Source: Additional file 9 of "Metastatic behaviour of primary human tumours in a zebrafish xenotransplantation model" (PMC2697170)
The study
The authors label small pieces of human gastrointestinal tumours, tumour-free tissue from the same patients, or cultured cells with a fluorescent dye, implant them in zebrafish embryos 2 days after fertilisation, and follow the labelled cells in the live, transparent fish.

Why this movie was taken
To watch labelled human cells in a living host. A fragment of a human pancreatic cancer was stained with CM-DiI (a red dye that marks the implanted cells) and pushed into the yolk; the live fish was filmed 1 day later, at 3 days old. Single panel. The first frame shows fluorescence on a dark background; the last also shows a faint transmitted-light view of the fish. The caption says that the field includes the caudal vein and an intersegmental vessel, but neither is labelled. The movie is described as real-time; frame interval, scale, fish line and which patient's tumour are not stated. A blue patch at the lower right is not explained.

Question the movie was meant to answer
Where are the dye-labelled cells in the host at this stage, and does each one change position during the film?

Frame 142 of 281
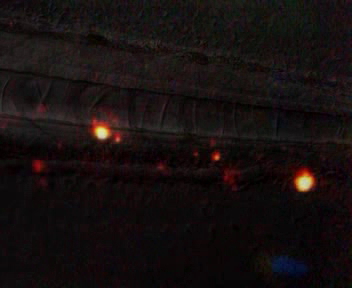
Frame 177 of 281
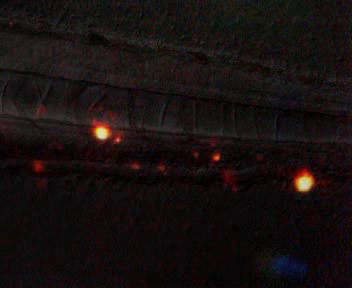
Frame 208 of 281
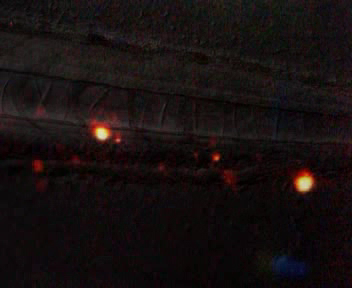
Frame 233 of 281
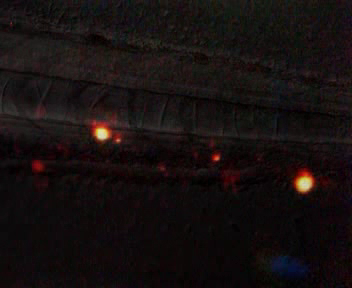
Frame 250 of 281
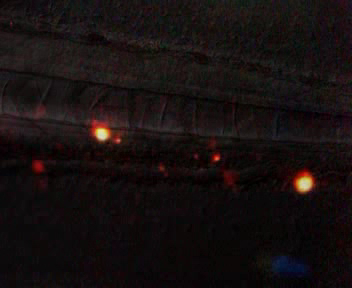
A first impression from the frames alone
One weak labelled object travels headward in the expected venous direction, but decelerates strongly. Seen in frames: a weak spot separates from the mid-strip deposit by frame 177, dips ventrally at 185, nearly fades around 193, reappears further headward at 201-209, and by 217-233 is a diffuse smudge advancing far less per frame. Both intense bodies stay put, so whole-fish motion does not explain it. Established knowledge: blood in the caudal vein runs headward, and crawling cells are orders of magnitude slower if the film is real-time. Inference: the slowing and dorsal shift suit rolling or intermittent adhesion on venous endothelium, or diversion into a slow side channel of the caudal plexus. This would be slow, interrupted transport of tumour-derived label rather than simple free flow. The fade means the identity of the object across frame 193 is not certain.

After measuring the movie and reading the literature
Drifting tumour-labelled spot slows, then probably speeds up
One small red spot derived from a human pancreatic tumour drifts headward through the tail of a young zebrafish, slows about five- to seven-fold as it rises toward the back, and then probably speeds up again and vanishes; why it slows cannot be told from this film.

The test that would decide the mechanism cannot be run. To say that this object rolls or sticks, one must show that it moves more slowly than the blood around it. The vessels are not labelled, and the transmitted-light picture is a frozen overlay: it shifts at most 0.04 pixel while the two bright bodies shift nearly 3. Red-cell flow is therefore invisible here, and Additional file 6 gave no usable speed.

What is seen is one object in one fish. After drift removal a single curved trace runs headward from x about 165 to about 49, frames 160-244. With baseline and sham frames kept apart, its local signal exceeds every sham in 18 of 18 exposures in two splits and 17 of 18 in a third. A weak peak persists at the expected place across frame 193, so one object is more likely than two. It does not consume the mid-strip deposit, which is dimmer while it travels but returns to 52 units, its earlier level.

The slowing is real in the image plane: from 2.3-3.4 pixels per file frame to about 0.5, after a brief dip and catch-up at frames 185-199. The red signal is renewed only every 4.7 file frames, so the stepwise look is the camera and heartbeat-linked pauses cannot be tested. The slow phase coincides with a rise from the ventral to the dorsal side. From frame 227 the spot overlaps a weak static deposit and is poorly resolved. Then one exposure shows a streak running ventrally and headward, stronger than all shams, and the object is gone. Renewed speed is thus probable but rests on one exposure.

I favour passive transport through a slower branch of the caudal plexus, where neighbouring branches are known to differ in flow, perhaps with some turning into depth. This is inference. Adhesion or rolling is not excluded.

The paper reports a moving cell in this film, passing through the caudal vein and into an intersegmental vessel. I found no signal continuing dorsally, but injected spots show that a fast dim one would usually be missed, so I do not contradict the authors. Their file 10 shows one other cell in slow, uneven passage in a labelled caudal vein. Figures 3, 4 and 5 and Additional files 7 and 8 are stills; Figure 5E places pancreatic tumour cells at the same plexus. No speed is plotted.

What remains new is one speed profile. It is an ordinary instance of uneven transit, of low interest.

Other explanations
1. Wall contact (rolling or transient adhesion): fits 0.5-0.8 px per frame at frames 209-234 and sudden departure. Against: slowing is smooth and tied to a change of direction. Not tested; about 20%.
2. Motion into depth, so true speed changes less: fits fading at 193-201 and 227-241. About 12% as main cause.
3. More than one object: unlikely across 193; more possible for the last streak. About 8%.
4. Entry into an intersegmental vessel, as the caption says for a moving cell: dorsal window frames 225-281 gives 9.9 against sham maxima 7.0-18.5. Injected spots: a slow mover of amplitude 25 or more would be found (6 of 6), but one at 3 px per frame of amplitude 15-35 only 2 of 6, equal to false-positive level or little better. So fast, dim entry is not excluded. About 5%.
5. Crawling dye-bearing host phagocyte: too fast if the film is real-time as stated. Very unlikely.
6. Stage drift, bleaching, compression: rejected; static bodies share a 3-px drift, the object travels >110 px.

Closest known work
PMC2697170 (source, opened): same film, reports the moving cell, and slow passage in file 10; gives no speed profile.
PMC8318303 (opened in passages, nearest mechanism): flow speeds diverge between neighbouring caudal vein branches at 48-73.5 h; red cells, no tumour cells.
PMC8222393 (opened in passages): tumour cells arrested in the zebrafish caudal plexus, with arrest linked to permissive flow; injected mouse line, counted at hours, no deceleration track.
PMC8636484 (opened in passages): tumour cells diverted into low-velocity zones at bifurcations; model, microchannel and mouse.
PMC5054008 (opened in passages): model of red cells among pillars of the caudal plexus.
PMC13115945 (search abstract only): melanoma rolling and arrest under shear in a chamber.
Left as new: only the speed profile of one object.

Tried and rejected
Cardiac rhythm: not testable with blended exposures every ~4.7 frames. Red-cell flow in the main film: impossible, brightfield frozen. Red-cell speed from file 6: best lag-3 correlation 0.11, inconclusive. Claim that entry into an intersegmental vessel is ruled out: withdrawn after the injection test. Other movers: two single-exposure flashes dorsal to the strip, frames 71-75 at (90,76) and 85-89 at (247,102), not trackable.

